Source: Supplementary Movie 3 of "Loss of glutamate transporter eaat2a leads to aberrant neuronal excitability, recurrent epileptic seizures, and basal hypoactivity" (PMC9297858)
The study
EAAT2a is a transporter, found mainly on astroglia, that removes the excitatory neurotransmitter glutamate from synapses. The authors made zebrafish lacking it by CRISPR/Cas9 and compare neuronal and astroglial activity in mutant larvae and their siblings.

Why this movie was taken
It is part of the recordings of neuronal activity without any applied stimulus. The larva is an eaat2a−/− mutant, 5 days post fertilization, carrying Tg(elavl3:GCaMP5G), so neurons express the calcium sensor GCaMP5G (shown in grey, brighter when calcium rises). It was held in low-melting agarose with the tail free. Single panel, widefield epifluorescence, 20× water immersion objective, methods state 4 images per second; played in real time. The printed clock runs from 00:00:00 to 02:50:37 min, most likely minutes:seconds:hundredths (about 2 min 50 s). No scale bar and no region labels in the frames. A companion movie shows an eaat2a+/+ larva.

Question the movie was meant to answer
What does neuronal calcium activity look like over time across the brain of a larva without EAAT2a?

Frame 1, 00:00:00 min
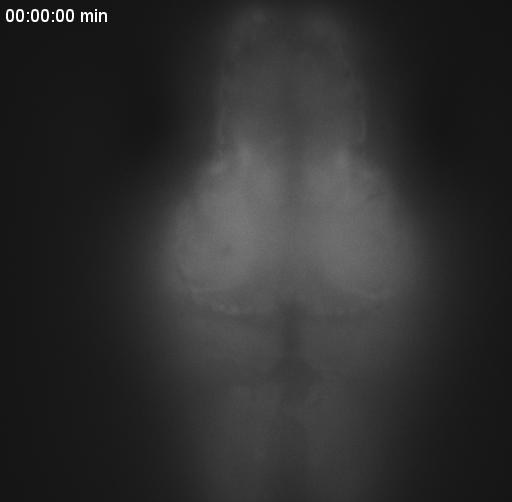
This is the brain of a living 5-day-old zebrafish larva seen from above, with the forebrain between the eyes, the paired optic tecta widening behind it, and the cerebellum and hindbrain running toward the trunk. Neurons carry GCaMP5G, so firing that lets calcium in raises their fluorescence. Normally, neurons release glutamate to excite their partners, and astroglia take it up through transporters such as EAAT2a. This ends each signal and limits spillover to neighbouring synapses, while inhibitory neurons restrain recurrent excitation. Without EAAT2a, glutamate might linger and push the network toward runaway synchronous firing, or chronic exposure might instead leave neurons less responsive between bouts. The recording tests how these possibilities play out without a stimulus.

At the start, the mutant brain appears to be in a quiet, low-calcium state: the signal is dim and roughly matched between left and right, with no region standing out as intensely active. The tecta are brighter than the forebrain and hindbrain, but this probably reflects dense, superficial labelled neurons and neuropil as much as activity. One frame cannot separate resting fluorescence from ongoing firing, and widefield blur pools many cells, so sparse activity could be hidden. This frame is the baseline for later changes.

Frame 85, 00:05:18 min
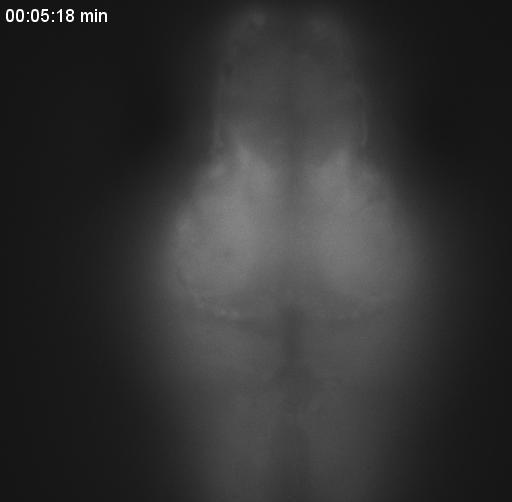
The mutant brain stays quiet for a little over four seconds. Near the end of the interval, neurons in the hindbrain and cerebellum begin a modest, shared rise, and the tecta follow more weakly. From about 4.7 s GCaMP5G increases on both sides; by 5.3 s its relative gain in the cerebellum and hindbrain, up to roughly a quarter, is about twice that in the inner and front tecta, while the forebrain changes little.

The rear edge of the tecta also shifts slightly tailward at the same moment, more than the front of the brain does. The larva has probably made a small movement with its free tail. Hindbrain circuits that drive swimming could therefore account for some of the calcium rise, but a change in focal plane could produce part of it too.

The rise is weak and does not yet show runaway excitation. Lingering glutamate could be helping activity recruit neighbouring circuits, but an ordinary motor bout would explain it as well. Whether the signal falls back or keeps growing will help separate these.

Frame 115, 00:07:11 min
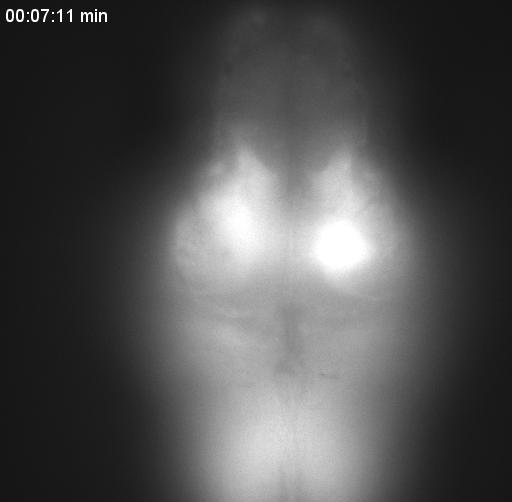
Neurons in the mutant hindbrain and midbrain are now escalating into intense, shared activity, as the earlier rise keeps growing instead of falling back. For most of two seconds the rear hindbrain leads: GCaMP5G there climbs on both sides until, at about 6.9 s, its relative gain is three to four times that of the tecta. The cerebellum also gains slightly more than the tecta. Then, within about 0.3 s, the midbrain surges: a focus near the middle of one tectum saturates the image, and a smaller, more forward patch in the opposite tectum reaches the same limit. The foci may lie in deeper midbrain, since widefield light pools depths. The forebrain remains near baseline, so the whole brain is not yet engaged.

This acceleration suggests positive feedback: active neurons recruit partners faster than inhibition can restrain them. In the sibling recording a smaller hindbrain-led rise falls back within a few seconds, so an ordinary motor bout could have started this event but no longer explains its growth. Glutamate left uncleared without EAAT2a probably contributes by prolonging excitation, though glutamate itself is not measured here. A seizure-like onset fits best.

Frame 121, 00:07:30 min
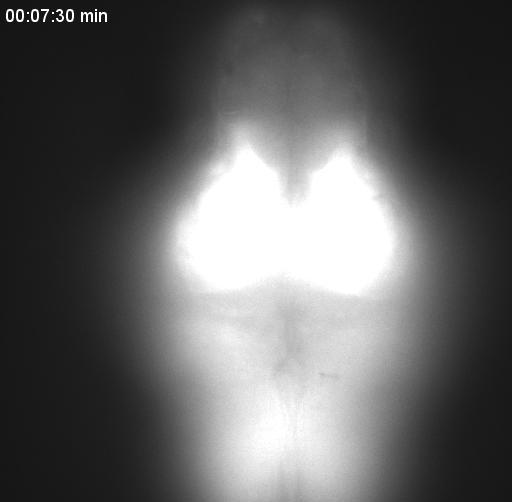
Within about 0.3 s, neurons across both halves of the mutant midbrain have joined the discharge. GCaMP5G goes from one large and one small saturated patch to saturation across nearly both tecta. The cerebellum and hindbrain also brighten strongly on both sides; the rear hindbrain is still ahead because it began rising earlier, while the cerebellar region gains at least as much in this step, helped by light scattered from the tecta. The forebrain remains dim; its gain is strongest beside the midbrain and fades forward, as scattered light would, and the glow bridging the midline may be the same.

This speed is too fast for glutamate diffusing across the brain. Axons and commissures linking the two sides probably carry the excitation, while impaired uptake without EAAT2a would act locally, prolonging each synapse's drive until inhibition fails. GCaMP5G lags firing, so neurons may have synchronised slightly earlier, and saturation of the image hides the true peak. The near-simultaneous bilateral recruitment strengthens the seizure-like reading, though the forebrain is not yet clearly involved.

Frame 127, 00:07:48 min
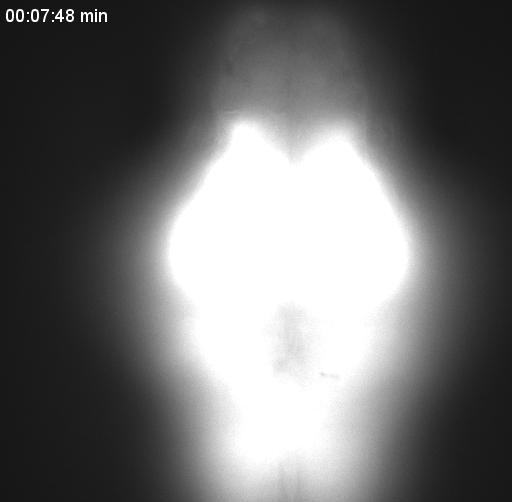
The discharge now fills the cerebellum and most of the hindbrain, so within about another 0.3 s both ends of the mutant's midbrain-hindbrain event have merged. GCaMP5G, which had been climbing in the cerebellum and hindbrain since before the tectal surge, reaches the brightness limit across the cerebellar region and down the hindbrain, with the outer flanks and rearmost part still below it. Only a midline patch, probably over the neuron-poor fourth ventricle, stays clearly dimmer. Scattered tectal light adds to this, but the hindbrain's own bilateral shape and earlier start show that its neurons are firing.

Excitation probably reverberates between the tecta, tegmentum, cerebellum and reticulospinal circuits rather than running one way down from the midbrain, with slow glutamate clearance prolonging the drive at each relay.

Saturation also narrows the gap between the front ends of the tecta, perhaps as pretectal or thalamic neurons join, though glare could do the same. The telencephalon remains dim, so it either has not been reached or is still being held by inhibition.

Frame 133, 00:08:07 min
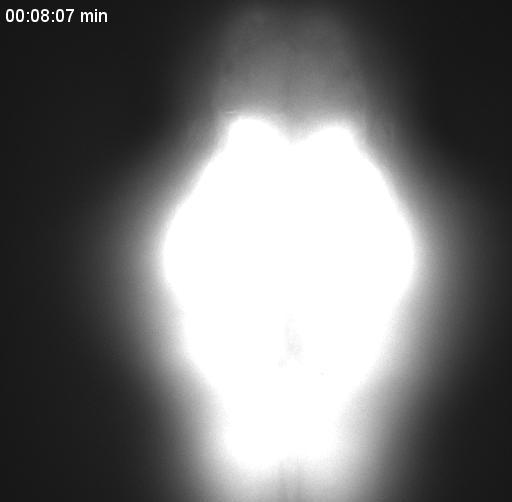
The discharge is still building across the mutant's midbrain and hindbrain, but it is now mostly filling in regions already recruited rather than invading new ones. Over another 0.3 s or so, the bright area widens across the outer flanks of the cerebellum and hindbrain on both sides, so lateral neurons have probably joined the medial ones, with stronger scattered light adding to the width. Calcium may also be accumulating from firing that began earlier, because GCaMP5G rises slowly.

The dim midline patch nearly disappears, but light from saturated neighbours spilling over the ventricle explains that better than new firing there. At the front, the bright area forms two fuller, rounded lobes and the gap between them shrinks, making pretectal or thalamic recruitment somewhat more plausible, though glare remains possible.

The telencephalon gains some light, but in a smooth gradient that fades away from the midbrain, as scatter would, so there is no sign yet of its own discharge. Sparser excitatory input, stronger local inhibition or simply a later arrival could explain the lag; impaired glutamate clearance evidently has not made every region fire together.

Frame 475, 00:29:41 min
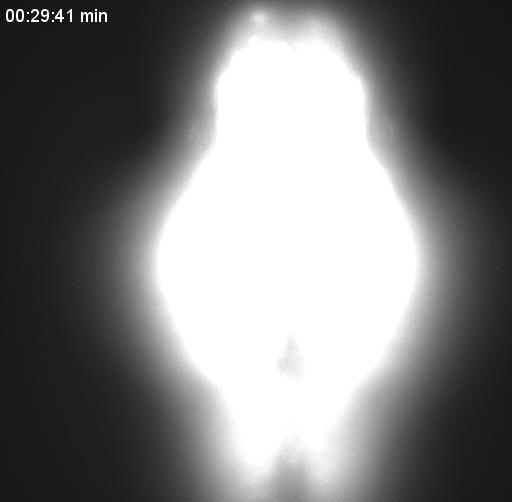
The mutant's telencephalon has now joined the discharge, first slowly and then abruptly, making this a brain-wide, seizure-like event. After a short plateau, the midbrain-hindbrain discharge intensifies again from about 11 s, reaching its widest extent, farthest down the hindbrain, at about 15 s. From about 13–14 s GCaMP5G in the telencephalon begins a steady climb, rear first. At about 27–28 s the climb turns steep and a bright front sweeps forward through most of the telencephalon on both sides within one to two seconds, reaching the foremost lobes only partly.

Scattered light cannot explain this, because the glow beside the midbrain and the hindbrain's own signal were already easing while the telencephalon kept rising. The forebrain was therefore recruited late, not spared: some 6 s behind the midbrain for its first rise and 20 s for its full discharge. Late telencephalic recruitment is also known from drug-induced seizures in zebrafish [PMC6707163], although another study found the forebrain leading [PMC6424556].

Such a delay is far too long for axonal conduction alone. Probably sustained input, with glutamate and potassium building up where clearance fails, wore down forebrain inhibition until its own recurrent excitation took off. Slow wave-like spread is an alternative.

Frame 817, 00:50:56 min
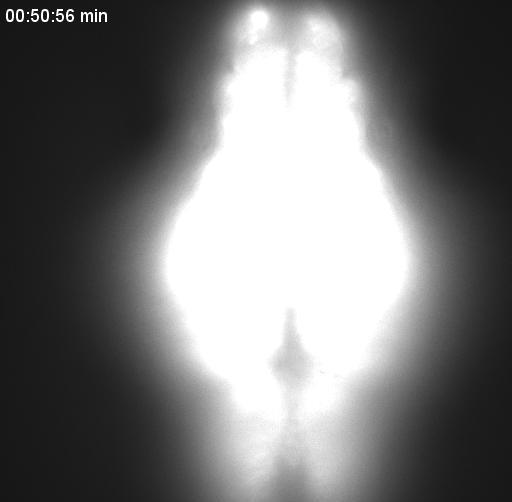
The discharge finishes spreading through the mutant's forebrain, then that region too begins a slow recovery. The foremost paired lobes, probably the olfactory bulbs, brighten in two steps: after pausing at about 30 s they jump again at about 31 s and peak by about 32–33 s. Ending a rear-to-front sequence that took several seconds, this makes slow, wave-like recruitment within the forebrain more plausible, perhaps carried by local build-up of potassium and glutamate.

The front lobes start to fade almost as soon as they peak, except for one persistent spot, and the telencephalic midline reappears by about 44 s. The rear hindbrain, already fading since about 20 s, continues down as the ventricular patch enlarges, then slows. The saturated area over the tecta narrows only slightly.

This decline is much slower than GCaMP5G's own decay, so neurons are probably still firing or depolarised, or clearing a heavy calcium load. No fresh burst is visible. Potassium currents, ion pumps, transmitter depletion and remaining glutamate transporters could be ending the event, so losing EAAT2a need not abolish termination.

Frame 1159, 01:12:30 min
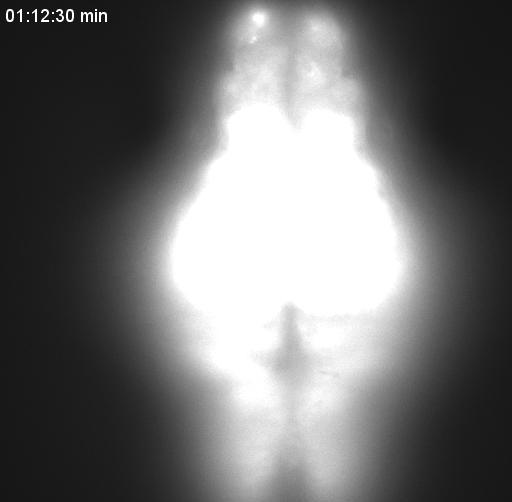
The mutant brain keeps recovering region by region, with no fresh burst, while the tecta and the tissue just in front of them stay at the recording's brightness limit. The telencephalon leaves saturation from front to rear, its midline opening by about 58 s. By 65 s its rear border stands out against two rounded, still saturated lobes, probably diencephalon, and then barely moves. Such a stable edge makes the earlier reading of these lobes as glare less likely.

Behind the tecta, the cerebellum and hindbrain also emerge from saturation. One side emerges first, but the other was already several per cent brighter before the event, so this does not show that the two sides recover differently.

The same caution applies to the forebrain, which joined last yet leaves saturation before the midbrain. The tecta reach the limit at little more than twice their starting level, whereas the dimmer telencephalon can rise about fourfold before it clips, and it is still at more than three times its starting level. Its calcium may therefore be no nearer to rest than the midbrain's. Continued firing or a large calcium load, with poor glutamate clearance perhaps prolonging both, could sustain all these regions. The network has not yet reset.

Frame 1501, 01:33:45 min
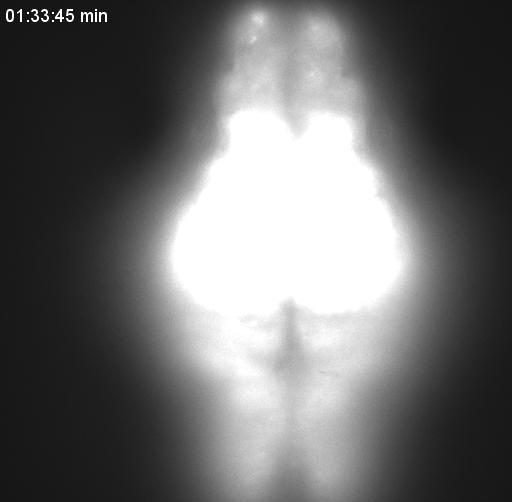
The mutant brain is still winding down smoothly and on both sides together. The brighter side of the cerebellum and adjoining hindbrain leaves saturation between about 75 and 90 s, so the rear border of both tecta now stands out. It does so some 20 s after its partner, but mostly because it was brighter before the event; relative to their starting levels the two sides stay close, with at most a slight excess at the outer cerebellum.

GCaMP5G also keeps sinking through the telencephalon, and the persistent spot in one front lobe, probably the olfactory bulb, fades. The tecta and probable diencephalon remain at the recording's brightness limit and shrink only slightly at their edges. Light scattered beside the tecta, which is not clipped, falls by only about a tenth of its excess, so midbrain calcium is probably close to a plateau.

No region rebounds, which argues against repeated large bursts, although weaker sustained firing could be holding calcium up. Poor glutamate clearance may prolong this phase, but it is not re-igniting a visible discharge here. Reduced excitability after the event could explain that, but the movie cannot yet show it.

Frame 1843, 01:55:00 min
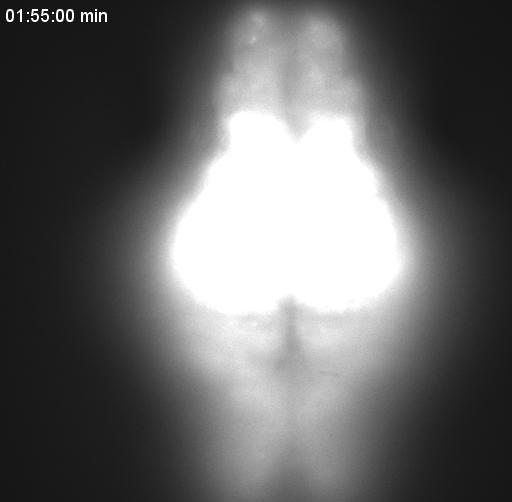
The mutant hindbrain now starts to recover faster while the midbrain almost stands still, and no new discharge appears. GCaMP5G in the rear hindbrain loses more than a quarter of its excess in these 21 seconds, falling about three times as fast at the end as it did around 70 s, and the cerebellum begins to speed up as well. The front lobes fade steadily, but the telencephalon behind them nearly levels off, perhaps because light from the diencephalon adds to it.

A fall that accelerates is not what passive calcium clearance alone would give. Hindbrain neurons have probably stopped a sustained firing or depolarisation that held calcium up, or calcium has dropped into the range where GCaMP5G responds steeply.

The tecta and probable diencephalon are still at the recording's brightness limit nearly 110 seconds after onset. The unclipped light beside them falls by only a few per cent of its excess, so midbrain calcium remains high; whether neurons are firing or slowly clearing their load is hidden. Poor glutamate uptake could prolong either state. The brain also holds its position, giving no sign of a strong swim bout. This fits reduced excitability but does not prove it, since quiet activity alone cannot show whether these neurons could respond.

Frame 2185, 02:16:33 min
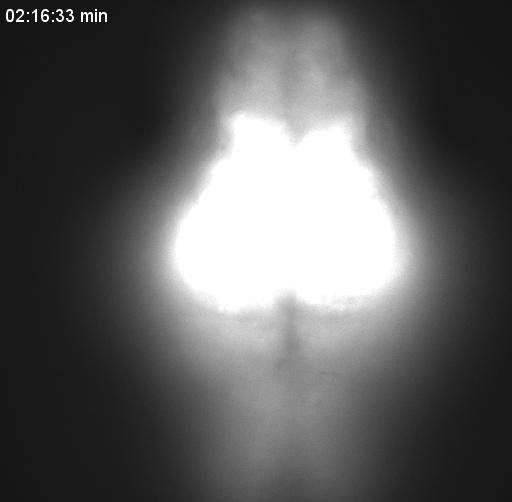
The mutant brain is still recovering without any new burst, and the midbrain is now starting to come down too. The rear margin of one tectum, then of the other, breaks into small patches just below the recording's brightness limit, and the front lobes (probable diencephalon) pull back slightly. Calcium is therefore probably falling across the midbrain, showing first at the rim, where thinner labelled tissue sends less light; the unclipped glow beside the tecta also begins to drop faster. The patchiness suggests that local groups of neurons differ in calcium load or GCaMP5G level. The core remains clipped, so ongoing firing there cannot be excluded.

The hindbrain now fades at its fastest, its paired bright bands nearly dissolving, and from about 125 s the telencephalon leaves its near-plateau and drops quickly as well. The cerebellum stays brighter beside the tecta, partly from their scattered light. The quickening therefore appears in the hindbrain first and the forebrain and midbrain later, as if sustained drive were ending region by region and calcium pumps were catching up. Remaining transporters may also be lowering glutamate, though the movie cannot show that.

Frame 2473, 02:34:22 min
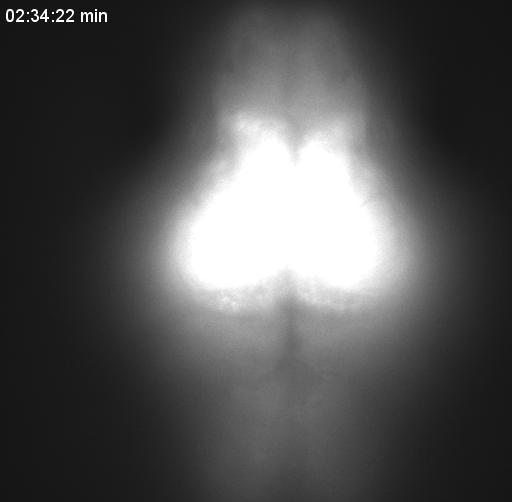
The mutant midbrain is now clearly recovering, nearly two and a half minutes after the discharge began. GCaMP5G drops below the recording's brightness limit along the rear tecta, the outer flanks and the front of the probable diencephalic lobes. The saturated area draws inward steadily on both sides while the tectal outline stays in place, so this is a fall in signal rather than movement.

The rear tectal rim now resolves into a fine-grained band, probably densely packed cell bodies, with a few spots staying brighter. Those spots were already bright before the event, so these cells may simply carry more GCaMP5G, although slower calcium clearance could add to it.

The telencephalon and hindbrain fade over the same seconds, partly because less light scatters from the midbrain. Such a smooth decline fits calcium pumps and exchangers gaining on a shrinking influx; bleaching may add a little. No rebound appears, so without EAAT2a the network still terminates its discharge, presumably through remaining glutamate uptake, inhibition and ionic recovery. The clipped core could still hide firing.

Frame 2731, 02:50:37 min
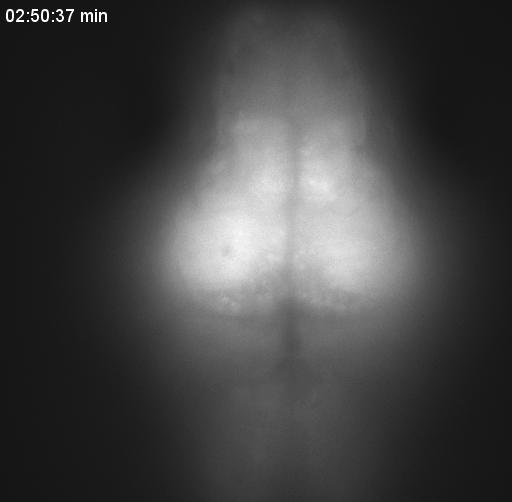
The mutant midbrain core finally falls below the recording's brightness limit, so calcium is now visibly dropping throughout the network. GCaMP5G recedes inward over about 10 s: the midline between the tecta opens by about 2:42, one tectum comes down next, and the opposite tectum follows a few seconds later. Paired groups of neurons beside the midline, probably pretectal or thalamic, also stay bright late. This order may reflect local calcium load or residual firing, but also how bright each area was at rest.

The unclipped core declines smoothly, with no large synchronous bursts. That alone covers only these last seconds, but the glow beside the tecta, never clipped, also fell without a bump after its peak, which makes large hidden bursts during the saturated minutes unlikely; weak asynchronous firing remains possible. Pumps and exchangers are probably outpacing calcium entry.

The recording ends with the tecta still at about twice their starting level, while the rear hindbrain is within about 15% of its own. Without EAAT2a, this brain produced one prolonged, seizure-like event that ended on its own; attributing it to the mutation requires the sibling comparison.

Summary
Neurons excite one another with glutamate; astroglial uptake and inhibition normally keep that excitation brief and local. In this EAAT2a-deficient larva, calcium stayed low for a little over 4 s, then rose in the hindbrain and cerebellum, more weakly in the tecta, alongside a probable small movement. The rear hindbrain led until about 7 s, when foci in both tecta brightened to the recording's limit. Within about a second, both tecta, cerebellum and most of the hindbrain were saturated, a speed that fits axonal recruitment, with slow glutamate clearance probably strengthening it locally. The discharge was widest at about 15 s. The telencephalon began to climb at about 13–14 s, discharged fully at 27–29 s, and the probable olfactory bulbs peaked at about 32 s, suggesting slow breakdown of inhibition or a spreading wave. The hindbrain faded from about 20 s and the forebrain from about 33 s, and after a slow phase the fall quickened, first in the hindbrain near 100 s, later in the forebrain and midbrain. The midbrain core left the limit only by about 2:45. No second burst appeared. Inhibition, ion pumps and remaining glutamate transporters probably ended the event, but the movie does not show which.

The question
Without EAAT2a, this brain was quiet at first, then produced one spontaneous, seizure-like discharge that reached every visible region and faded over more than two minutes. The movie answers the descriptive question clearly for this larva: 00:00:00 shows the quiet state, 00:07:30 the bilateral surge, 00:29:41 forebrain entry (most of the telencephalon), 00:50:56 recovery beginning at both ends, and 01:55:00 to 02:50:37 the later recovery. The sibling recording, about a minute and a half long, shows only small fluctuations and one hindbrain-led rise of about 50% (about 20% in the tecta) that was over in roughly four seconds, so normal brains also have brief shared events but this one did not escalate. The question is still answered only partly. Clipping at the recording's brightness limit hides peak activity, slow calcium signals cannot resolve spikes, glutamate was not measured, and one animal per genotype gives no event frequency. Later work from the same group reports spontaneous seizures in roughly 57–60% of such mutants per hour, lasting up to more than 6 min, with low activity between them [PMC12227200].

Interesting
1. The forebrain first rose about 6 s after the midbrain and fully joined about 20 s after it, from rear to front. Inhibition may have held until potassium and glutamate built up. The delay is clear; its cause is uncertain. Late telencephalic recruitment was also seen in drug-induced zebrafish seizures, where extracellular glutamate rose massively [PMC6707163], but another study found an anterior-to-posterior order [PMC6424556]. Imaging glutamate with iGluSnFR alongside a red calcium sensor, or weakening forebrain inhibition, would test this.

2. The midbrain recovered last, but by less than it seems. It left saturation more than 100 s after the front telencephalon, largely because it was brighter at rest; returning to twice the starting level took until about 125–150 s in the hindbrain, cerebellum and forward forebrain, and about 170 s in the tecta. Persistent firing or a larger calcium load could explain the remaining lag. Lower-gain imaging with tectal electrodes would separate firing from slow clearance; restoring EAAT2a in astroglia would test whether uptake shortens recovery.

3. Hindbrain and cerebellar calcium rose about two seconds before the tectal surge, near a probable movement, much as in the sibling's brief event. Motor activity or its sensory feedback may trigger the seizure where EAAT2a is missing, or both may be its first sign. Confidence is low from one event. Comparing many onsets with tail tracking, with and without paralysis, would distinguish these.

